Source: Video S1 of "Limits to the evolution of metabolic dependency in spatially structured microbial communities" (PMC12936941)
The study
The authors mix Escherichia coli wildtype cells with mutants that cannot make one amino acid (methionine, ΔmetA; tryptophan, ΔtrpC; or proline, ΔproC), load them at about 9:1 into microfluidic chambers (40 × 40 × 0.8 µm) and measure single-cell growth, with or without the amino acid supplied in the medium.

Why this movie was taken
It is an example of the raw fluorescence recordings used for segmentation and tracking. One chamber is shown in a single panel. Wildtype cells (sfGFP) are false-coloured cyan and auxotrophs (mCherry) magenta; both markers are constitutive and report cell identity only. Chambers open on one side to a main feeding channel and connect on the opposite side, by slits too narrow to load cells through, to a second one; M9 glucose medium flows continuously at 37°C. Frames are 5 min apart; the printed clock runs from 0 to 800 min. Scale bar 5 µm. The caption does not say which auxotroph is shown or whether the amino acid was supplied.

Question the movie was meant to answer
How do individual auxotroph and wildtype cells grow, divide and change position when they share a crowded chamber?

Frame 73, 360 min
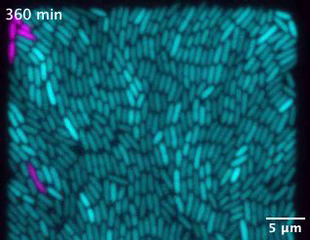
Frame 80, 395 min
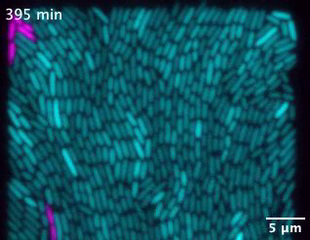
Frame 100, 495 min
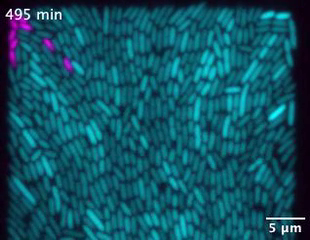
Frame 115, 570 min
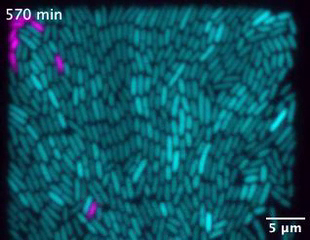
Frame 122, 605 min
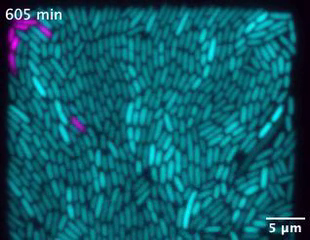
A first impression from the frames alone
A wildtype cell nearly stops growing for hours, then abruptly resumes near-normal growth and dilutes its sfGFP. Frames: this rod is recognisable from about 340 min. It barely moves, stays roughly 2.5 µm long from about 410 to 525 min and does not divide. By eye it is about 3.3 µm at 570 and 4 µm at 590 min, and it is two cells by 605 min. The daughters each lengthen to about 3.3 µm by 640 min, and the string looks like four cells by 650 min. Lengthening after about 550 min suggests doubling in about 60-75 min, close to the layer. The descendants look dimmer than the resting parent. Knowledge: a stable fluorescent protein accumulates when growth, and so dilution, slows. Inference: a prototroph left a slow or dormant-like state, or a local physical or nutrient restraint was released. The switch looks step-like and no environmental change is stated. It also shows that slow growth here is not unique to auxotrophs. I think this is the most informative single-cell event in the movie.

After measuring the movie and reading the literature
One normal bacterium nearly pauses, then restarts
In one crowded chamber, one unmutated E. coli cell grew about five times slower than cells around it for more than four hours, then within about 25 minutes returned to normal growth and produced two normally growing daughters; why is not known.

What cannot be tested comes first. All three movies show one chamber, there is no stress or damage reporter, and the parent's fluorescence is clipped by the display. The cause is therefore unknown, and the finding rests on one cell.

That cell is real and its growth changed. It is an unmistakable bright rod beside the right wall, followed by eye and fitted in every frame. It lengthened from 1.6 µm at 300 min to only 2.5 µm at 540 min, its specific growth rate sinking from 0.16 to 0.065 per hour. After about 550 min the rate rose to 0.35, then 0.72 per hour. A break near 550-560 min fits clearly better than smooth curves. It separated by about 595-600 min, and both daughters grew at about 0.6 per hour and divided at about 645 min. Phase contrast shows the same cell and event. Growth was very slow rather than absent, and the slow phase began earlier than stated, by eye near 220 min. Descendants did dim, from 2.05 to 1.65 times the field, but the parent's dilution cannot be measured.

Neighbours argue for a state of the cell itself. Of 18 tracks of other cells within 2.4 µm that began before the switch, all 18 grew at 0.41-0.91 per hour, and the nearest 9 matched the rest of the chamber at 0.54. A medium change is thus unlikely. Some measurements point the other way. Local tissue-like expansion dipped and then rose close to the switch, gaps opened along the wall at that time, and about 8 of 19 other slow wildtype tracks lie near walls. Yet similar gaps adjoined the rod from about 370 to 495 min without effect. I put a cell-specific state at about 60% and wall release at about 25%.

Slow wildtype cells are not news: the paper's Fig S1a and S5b plot a tail near zero. The switch is not described in what I read, and a lifetime exponential fit would give about 0.13 per hour with R2 0.94 and hide it (inferred). Long spontaneous slow growth in constant medium is known, with RpoS pulses (PMC6297224). What remains new is one well-measured example in a packed chamber. Raw data from the other chambers could show how often such cells occur and whether restarts follow wall gaps.

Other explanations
1. Physical or surface restraint at the wall, then released (about 25%; untested). For: rod beside the wall, pale in phase at about 280-360 min, fluid gaps just upstream at 555-600 min, local flow change near the switch, several other slow tracks near walls. Against: similar fluid gaps already adjoined the rod at about 370-495 min with no speeding up; 18 of 18 nearby tracks grew normally; the rod kept turning and drifting.
2. Local nutrient shortage relieved (about 7%). Against: neighbours 0.8-2.4 µm away grew normally. For: the local flow dip.
3. Marker or toxic load (about 3%). For: brightness-rate correlation. Against: growth resumed while still at ceiling brightness; brightness rose after growth was already slow.
4. Swap, focus or display artefact for the length result (about 2%). Against: frame-by-frame viewing and phase contrast. For the brightness result the display ceiling is a real artefact.
5. Transient genetic change or anything else (about 3%): not tested.

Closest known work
Nearest, opened: PMC6297224. E. coli in constant conditions shows multi-generation RpoS pulses with slow growth in a minority of lineages, in mother machines, another device and on agarose; RpoS prolongs low-growth events, and delta-rpoS cells have them too. Same: spontaneous long slow growth. Different: plasmid reporter, faster growth (about 1.4/h). Left as new here: only one example inside a packed wildtype-auxotroph chamber, with neighbours measured.
PMC12802146 (opened): aggregates slow old-pole mothers, daughters rejuvenate. Different: gradual; here the change came before division and both daughters were fast.
Not opened, abstract openings only: PMC11963536 (damage partitioning and persistence), PMC9136515 (heterogeneous SOS under DNA damage), PMC11773413 (stalling and resumption after nutrient shifts).

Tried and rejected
First length script failed and was replaced. First whole-movie segmentation returned nothing; rerun on frames 61-124 only. Capsule fits before about 275 min locked on the wrong object and were discarded; fluorescence width and phase profiles fail from frame 117. Earlier draft counted 22 neighbours; one is the rod's daughter and 3 began after the switch, so the count is 18.
No frequency is claimed. Of 80 wildtype tracks of at least 14 frames, 21 are below 0.3/h; 2 of these 21 are pieces of the rod itself (0.12 and 0.13/h), leaving 19, not checked by eye. Long tracks favour slow cells. No second pause-and-restart was verified (0 sought by eye).
Tracker control: auxotrophs give median 0.08/h (16 tracks), wildtype 0.53/h (814 tracks). The direction matches the paper (about 0.2 and 0.7); both values are lower than the paper's.

